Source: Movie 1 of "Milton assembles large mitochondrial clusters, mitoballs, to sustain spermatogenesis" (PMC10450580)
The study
The authors examine how mitochondria are arranged in male germ cells of Drosophila melanogaster before meiosis, using live and fixed confocal imaging, electron microscopy and genetics. They use the word "mitoball" for a large ball-like group of mitochondria beside the nucleus of a primary spermatocyte.

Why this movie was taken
It is part of the basic description of mitoballs in flies with no mutation or knockdown stated. A testis from a bamGAL4 > UAS-mito-Dendra2 male (1 to 2 days old according to the methods) was dissected and imaged live in Schneider's medium on a confocal microscope. Mito-Dendra2 is a fluorescent protein targeted to mitochondria, expressed in early germ cells. It is shown in greyscale, so bright signal is mitochondria; nuclei and cell outlines are not labelled. No photoconversion is mentioned for this movie. There is one panel; the black strip at the right holds only the clock and scale bar. Frames are 30 s apart, from 0 to 15 min 30 s. Scale bar 10 µm.

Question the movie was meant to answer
What do the individual mitochondria and the mitoballs as a whole do over time, if anything?

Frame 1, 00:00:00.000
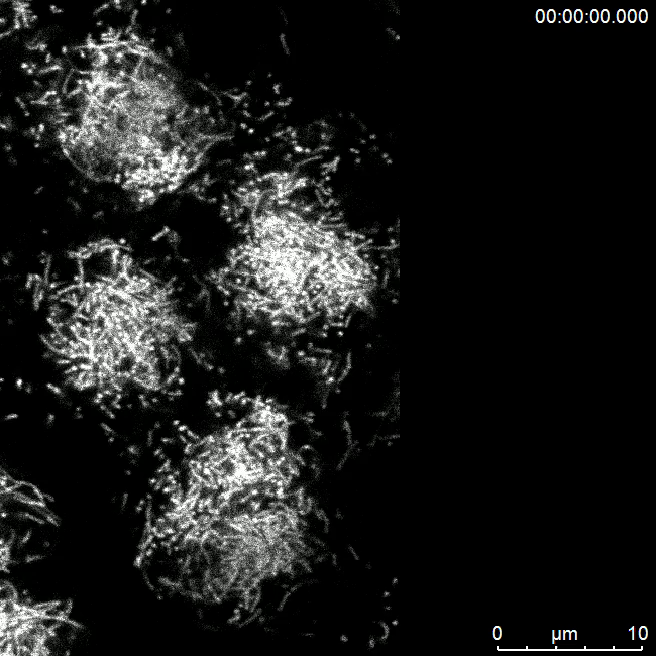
Primary spermatocytes in the fly testis spend a long premeiotic G2 growing and expressing the genes needed for meiosis and sperm formation. They develop in cysts of 16 sister cells joined by ring canals. In other work, mitochondria gather beside the nucleus in early, polar spermatocytes, disperse as the cell grows and gather again near the end of growth (PMC12562674). After meiosis they fuse and wrap into the nebenkern, which elongates along the flagellum (PMC4181656). A ball at the early stage may therefore not be carried straight into division, so any role in sharing mitochondria out is a guess here.

Mito-Dendra2 shows that the mitochondria are already gathered: four large clusters, each roughly 10 µm across, fit mitoballs in neighbouring spermatocytes, with parts of others at the edge. Each is a crowd of short rods, dots and curved threads up to a few micrometres long, many probably separate, rather than one fused mass. Some dots may be threads cut end-on by the optical section. Gathering is incomplete, since loose mitochondria lie around the clusters. Dark areas could be nuclei, mitochondria-poor cytoplasm or gaps between cells, as neither nuclei nor membranes are labelled.

One frame cannot tell a static, tethered aggregate from a dynamic one whose members move, exchange, fuse or divide; the time series tests this.

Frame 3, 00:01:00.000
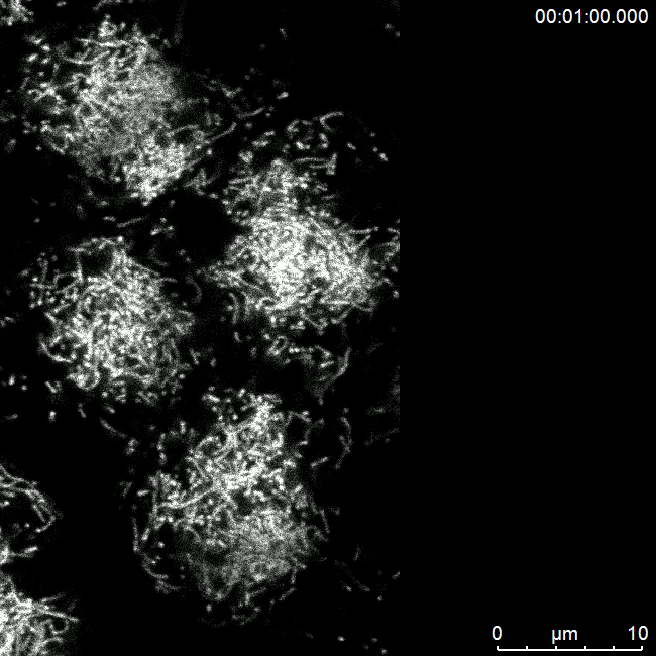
The mitoballs keep their places while their members rearrange, so the first minute favours a dynamic aggregate over a rigidly tethered one. All four stay beside the same neighbours at about the same size, yet the pattern of threads and dots inside each is largely redrawn within 30 s. In the lowest one, the upper half loosens into visible gaps and a long thread comes to cross its middle. Loose mitochondria around the clusters also shift and bend. Mobility is uneven: an arch of threads capping the middle-left mitoball at its upper left persists throughout.

Motors pulling along microtubules, or cytoplasmic stirring, could reshuffle mitochondria this fast; neither is labelled. What holds the group may be something else. In other work, polar spermatocytes kept their mitochondria gathered after brief microtubule depolymerisation, whereas some mitochondria strayed when F-actin was lost, and F-actin overlapped the cluster (PMC12562674). Actin or weak, reversible contacts are therefore better guesses than microtubules for cohesion. Some changes may be mitochondria moving through the optical section, and at 30 s spacing most cannot be followed individually. The longer thread is therefore not evidence of fusion, nor the gaps of mitochondria leaving.

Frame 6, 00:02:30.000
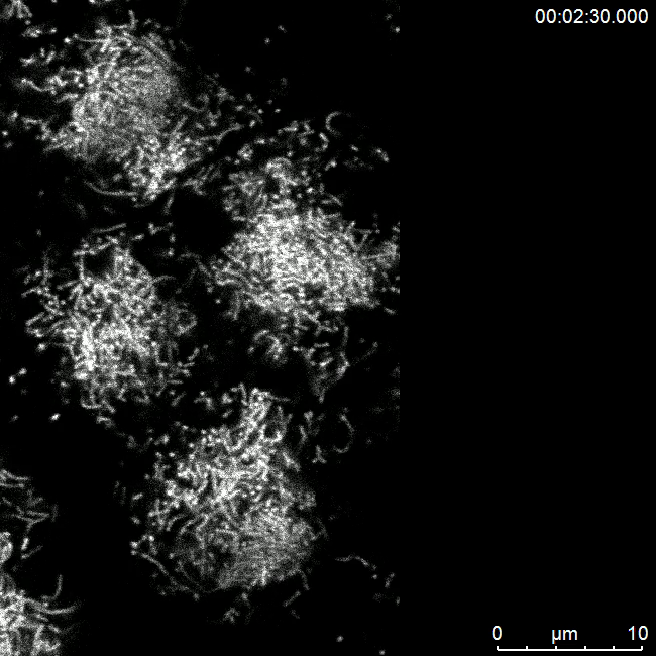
The spermatocytes keep all four mitoballs in place while the mitochondria inside continue to turn over their positions, so the reshuffling is sustained rather than a brief disturbance. No mitoball splits or joins a neighbour. The long thread across the lowest mitoball is no longer recognisable, which fits the earlier caution about fusion.

Some organisation outlasts individual positions. The arch on the middle-left mitoball still frames a dark pocket about 2 µm wide, probably something that excludes mitochondria, such as another organelle. Below it, the crowd redistributes: its right flank thins as the lower left becomes denser. The uppermost and lowest mitoballs each keep a dimmer, finely textured zone, where threads now run roughly parallel. Microtubules or a nearby nuclear surface could align them, but slightly out-of-focus or moving mitochondria could also soften the texture.

Loose mitochondria curl and shift without clear net recruitment. Local motion balanced by retention in the group is therefore plausible, though exchange with the surroundings remains unproven.

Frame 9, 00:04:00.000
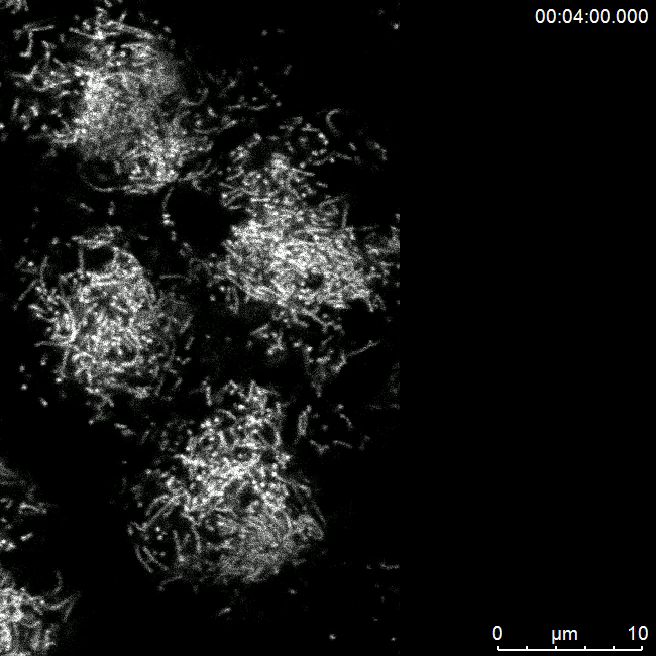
The spermatocytes hold their mitoballs together while local packing loosens and tightens, so cohesion does not seem to need fixed neighbours. In the lowest mitoball, the lower-left side opens into long, curved threads separated by gaps, while threads line up in a slanting band across the middle from 3:00 to 3:30 and the finely textured zone persists. In the middle-left mitoball, the dense lower-left patch tightens into a bright strand by 3:30 that is still visible at 4:00, as the right flank stays thin. Its arch and dark pocket endure, making a stable excluding structure there more likely.

In the middle-right mitoball, a gap about 1 µm wide at 2:30 nearly closes at 3:00, then reopens at 3:30 in the same place and remains at 4:00. Returning to one spot suggests a vesicle or another organelle that mitochondria can partly cover, though mitochondria may simply have parted or left the optical section.

Mitochondria now also line part of the rounded dark area beside this mitoball. That fits a nucleus or another large excluding body, but without a nuclear marker it remains a guess. No mitoball shows clear net growth or dispersal.

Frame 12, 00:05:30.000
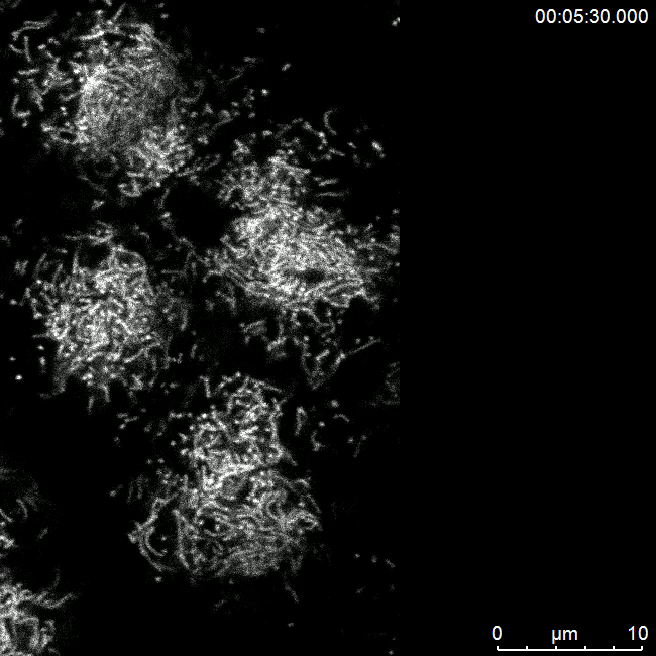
The mitochondria are forming short-lived local order within mitoballs that keep their places and overall size. In the middle-right mitoball, the hole open since 3:30 persists and stretches from about 1.3 to 1.8 µm in length, while threads beside it line up in arcs. Two minutes of persistence favours an excluding body, such as a vesicle or other organelle, over a chance gap. Its elongation could mean that this body deforms or moves, or that the section now cuts it differently.

In the lowest mitoball, much of the finely textured zone resolves into long, curved threads, so its softness was probably partly due to focus or motion. The band of threads across its middle, present since about 3:00, remains and now skirts a rounded, evenly dim patch a little over 1 µm wide. Curved threads border a larger pocket at its lower left. Shared microtubule tracks or packing around unlabelled organelles could align neighbours like this. By contrast, the uppermost mitoball's fine zone and the middle-left arch persist, so the mitoballs, and regions within one, are remodelled unevenly.

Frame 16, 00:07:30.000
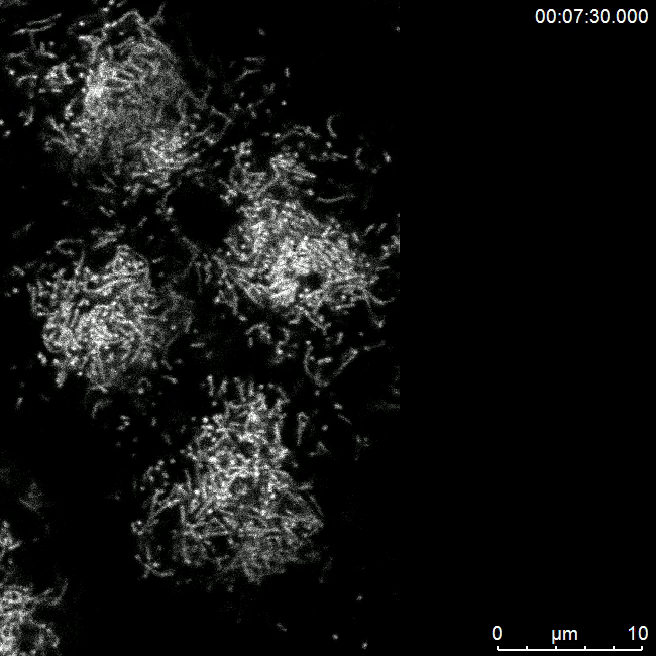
The mitochondria undo local order about as readily as they form it, while the mitoballs hold their places and rough size. In the lowest mitoball, the band across the middle breaks into rows of short threads by 6:30 to 7:00 and a mesh by 7:30, and the curved threads around the lower-left pocket fragment. The middle-left mitoball's threads line up roughly parallel around 6:30 to 7:00, then curve into a whorl by 7:30. Such short-lived alignment suggests changing tracks, flow or packing rather than a fixed scaffold. The whole field jumps together by about 0.7 µm between 7:00 and 7:30, so a slightly different focal plane could contribute to this last change.

The middle-right hole persists at about 1.2 by 1.8 µm, least elongated at 7:00. Four minutes of persistence while its neighbours change strengthens the case for an excluding body. The arch over the middle-left pocket is now broken, leaving an open notch.

The rounded dark area keeps its outline as the mitochondria lining it shift. At 4 to 5 µm it is small for a spermatocyte nucleus, unless cut off-centre.

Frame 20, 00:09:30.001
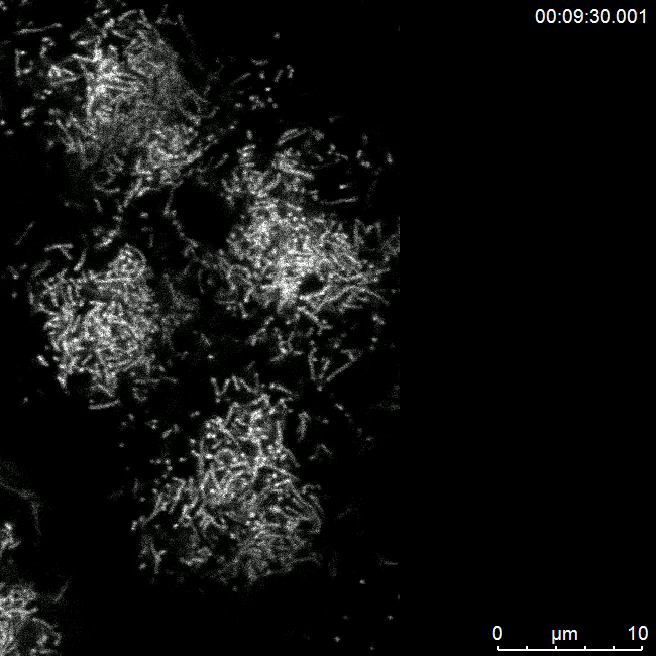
The mitoballs still hold together while their members reorganise, but the mitochondria are now rearranging more slowly. The pattern inside a mitoball correlates from one frame to the next at about 0.45 to 0.65 over these two minutes, against 0.25 to 0.4 in the first two. Dimming would lower this value, so a real slowing is likely; its cause, perhaps falling energy supply in excised tissue or light exposure, is a guess.

The stiller mitochondria nearby help narrow what drives motion. Between the middle-right and lowest mitoballs, two loose mitochondria have kept a recognisable V since about 6:00, and a short rod just below has stayed upright since about 3:00, with small bends. Uniform cytoplasmic flow should have displaced these too, so locally acting motors or contacts are more likely. The loose ones may be tethered, away from active tracks, or confined in a tapering corner of the cell.

The middle-left mitoball's whorl survives to 8:00, loosens into short rods and dots by 8:30, and repacks into a mesh by 9:30. The middle-right hole has stayed open for six minutes. At 9:30, a chain of mitochondria links the uppermost mitoball's lower edge towards the middle-left one. Without membranes labelled, it cannot show exchange between cells.

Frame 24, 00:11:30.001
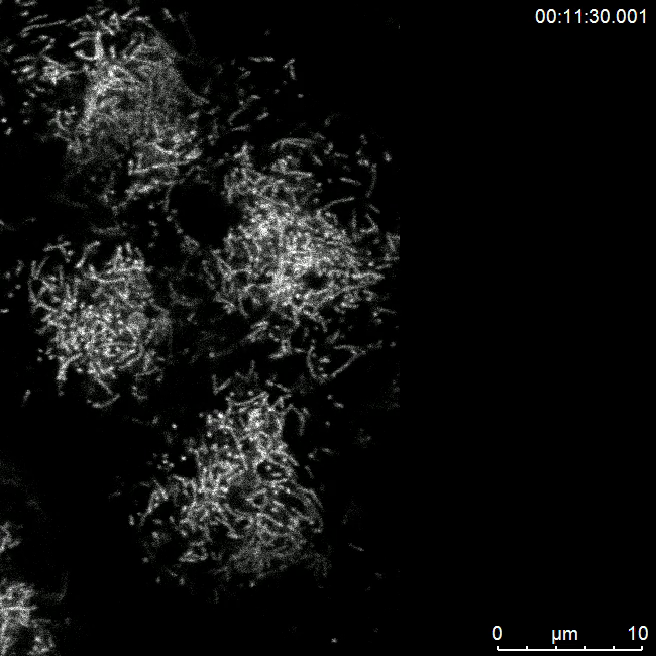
The mitochondria keep reshuffling after more than 11 minutes, though still less quickly than at the start, and each mitoball remains a separate group beside the same neighbours. Cohesion therefore still outlasts local arrangement. The chain leading from the uppermost mitoball towards the middle-left one is already broken at 10:00 and mostly gone by 11:30. It was a passing arrangement, or moved out of the section, rather than a lasting bridge. The middle-left mitoball's mesh becomes more dotted from 11:00. Fission could do this, but so could threads turning end-on.

Exclusion zones differ in how long they last. The middle-right hole stays about 1.1 by 1.7 µm and almost free of mitochondrial signal through 11:30, eight minutes after it opened, although the threads around it change. That is hard to explain as a chance gap and fits an embedded, unlabelled body. Meanwhile, a small gap edged by curved threads becomes clearer on the lowest mitoball's right side, and may be a newer one.

The loose V persists, though its arms bow and its point rounds: these mitochondria flex while staying put, consistent with local tethering or confinement.

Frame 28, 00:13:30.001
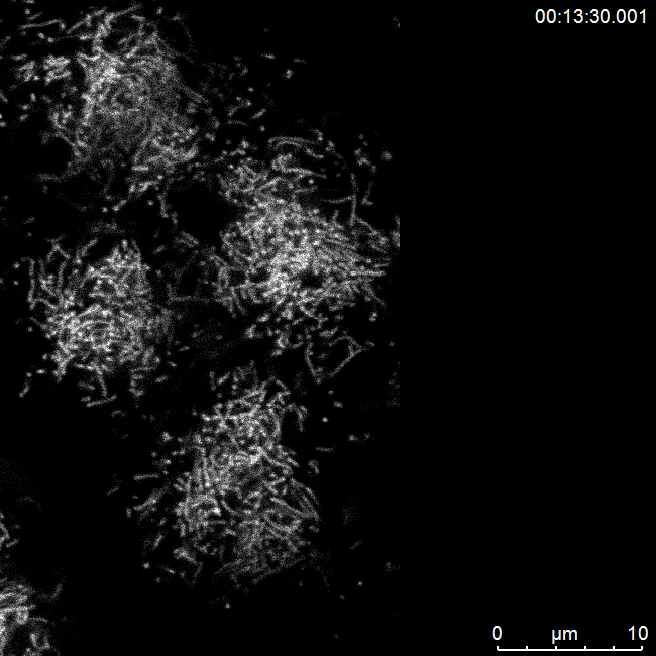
The mitochondria again build local order inside mitoballs that neither disperse nor merge. In the middle-left mitoball, the dotted mesh gives way from 12:30 to 13:30 to curved threads nested around a centre in its lower half, a second whorl after the one lost by 8:30. That quick return of threads makes lasting fission a poor explanation for the dots. Similar arcs are clear in the uppermost mitoball by 13:30. Packing around an unlabelled body or curved microtubules could bend neighbours together; neither is visible. In the lowest mitoball, threads line up side by side along the left flank from 12:30, while the right-side gap closes.

The middle-right hole stays open at about 1.2 by 1.8 µm. Over ten minutes it has kept within about half a micrometre of one place in its mitoball, so whatever excludes mitochondria there is held with the group rather than drifting through it. The right-side gap in the lowest mitoball, by contrast, lasted only a few minutes and could be simple parting of threads.

The loose V also remains, its point sharp again, so its bending was reversible, as expected of flexible mitochondria that are tethered or confined in place.

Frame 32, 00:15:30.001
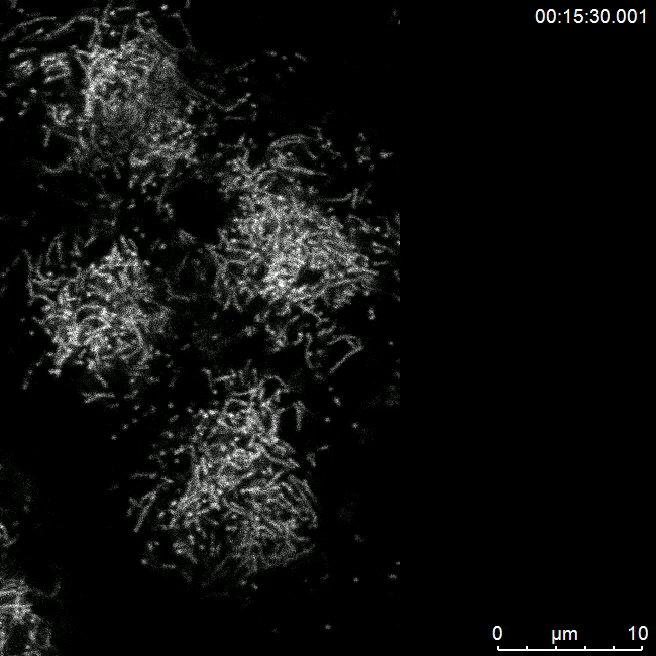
The mitochondria keep exchanging neighbours to the end of the movie, while the spermatocytes retain four separate mitoballs of roughly unchanged size. They do so more slowly than at first: the internal pattern now correlates at about 0.55 to 0.65 over 30 s, roughly twice the opening value. In the lowest mitoball, bright curved threads outline a ring at its centre from 14:00 that is less distinct by 15:30. It encloses a rounded, dim patch where similar patches have recurred since 4:00, so an unlabelled body there is possible. The parallel threads on the left flank are lost, while those on the right persist. The middle-left whorl opens into arcs over a small gap. The middle-right hole endures, now 1.9 µm long.

Mobility also differs at the periphery. A rod below the middle-left mitoball has stayed put since about 9:00, though the thread meeting it fades by 15:30. The loose V keeps its outline with its arms separated by a small gap, so it is probably two independently held mitochondria.

Over 15 minutes, then, mitoballs behave as stable collectives of mobile members whose motion slows. Motors with weak, reversible contacts or actin could explain this; fusion, fission and exchange remain unresolved, and tracking a photoconverted subset would help test them.

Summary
Drosophila spermatocytes gather mitochondria before meiosis. In other work this early cluster disperses during growth before mitochondria gather again near meiosis (PMC12562674), so what it is for remains open. Mito-Dendra2 shows four mitoballs, each roughly 10 µm across, as crowds of short rods, dots and curved threads rather than one fused mass. From 0:00 to 15:30 they keep their neighbours and rough size; none disperses or merges. Inside, mitochondria rearrange within 30 to 60 s: a band of threads lasts from about 3:00 to 7:00, and whorls come and go (7:30, 13:30). A chain between two mitoballs at 9:30 is broken by 10:00. Rearrangement slows: over 30 s the internal pattern correlates at 0.25 to 0.4 at first and 0.55 to 0.65 at the end. Some features last longer, including a hole in the middle-right mitoball from 3:30 and a few loose mitochondria that stay put. Motors could drive the motion; actin or weak contacts could hold the group, but none is labelled. The signal falls by nearly half, probably by bleaching, so brightness says little about mitochondrial number.

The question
Individual mitochondria move, bend and change neighbours throughout, more slowly towards the end, while the mitoballs stay together as stable groups. The movie answers this clearly at the level of the group: 0:00, 7:30 and 15:30 show the same four mitoballs with different internal patterns, and the first minute already shows redrawing within 30 s. For individual mitochondria the answer is partial. In the crowd, 30 s spacing and a single optical section prevent most from being followed, and some apparent changes may be movement through the section. The movie does not settle whether mitochondria fuse, divide, or join and leave the mitoball, nor what drives or holds them. In other work, brief microtubule loss left the early cluster in place while F-actin loss let some mitochondria stray (PMC12562674), so driving and holding may be separate.

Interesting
1. The middle-right mitoball carries a hole of about 1.2 by 1.7 µm, open without a break from 3:30 to 15:30 after opening and closing earlier, and held within about half a micrometre of one place while threads around it rearrange. It may be an organelle embedded among the mitochondria. I am fairly confident that something excludes them, but not of its identity. Markers for Golgi, lysosomes, lipid droplets and ER, in z-stacks, would test this.

2. A few loose mitochondria hold position for many minutes, notably a flexing V from 6:00 to 15:30 and an upright rod below it, while crowded ones reshuffle. Local anchoring, a lack of active tracks or confinement in a corner of the cell could explain this. My confidence is moderate, as few were followed. Faster imaging with labelled membranes, microtubules and ER, and motor or adaptor knockdown, would help.

3. Mitochondrial rearrangement slows in all four mitoballs. Dimming would have the opposite effect on the measurement, and the stiller loose mitochondria near the V change little, so focus drift is a poor explanation. Excised tissue running down, light exposure or a real change in the cells are all possible. I am fairly confident of the slowing but not of its cause. Repeating with less light, a later start and a readout of ATP or membrane potential could separate these.

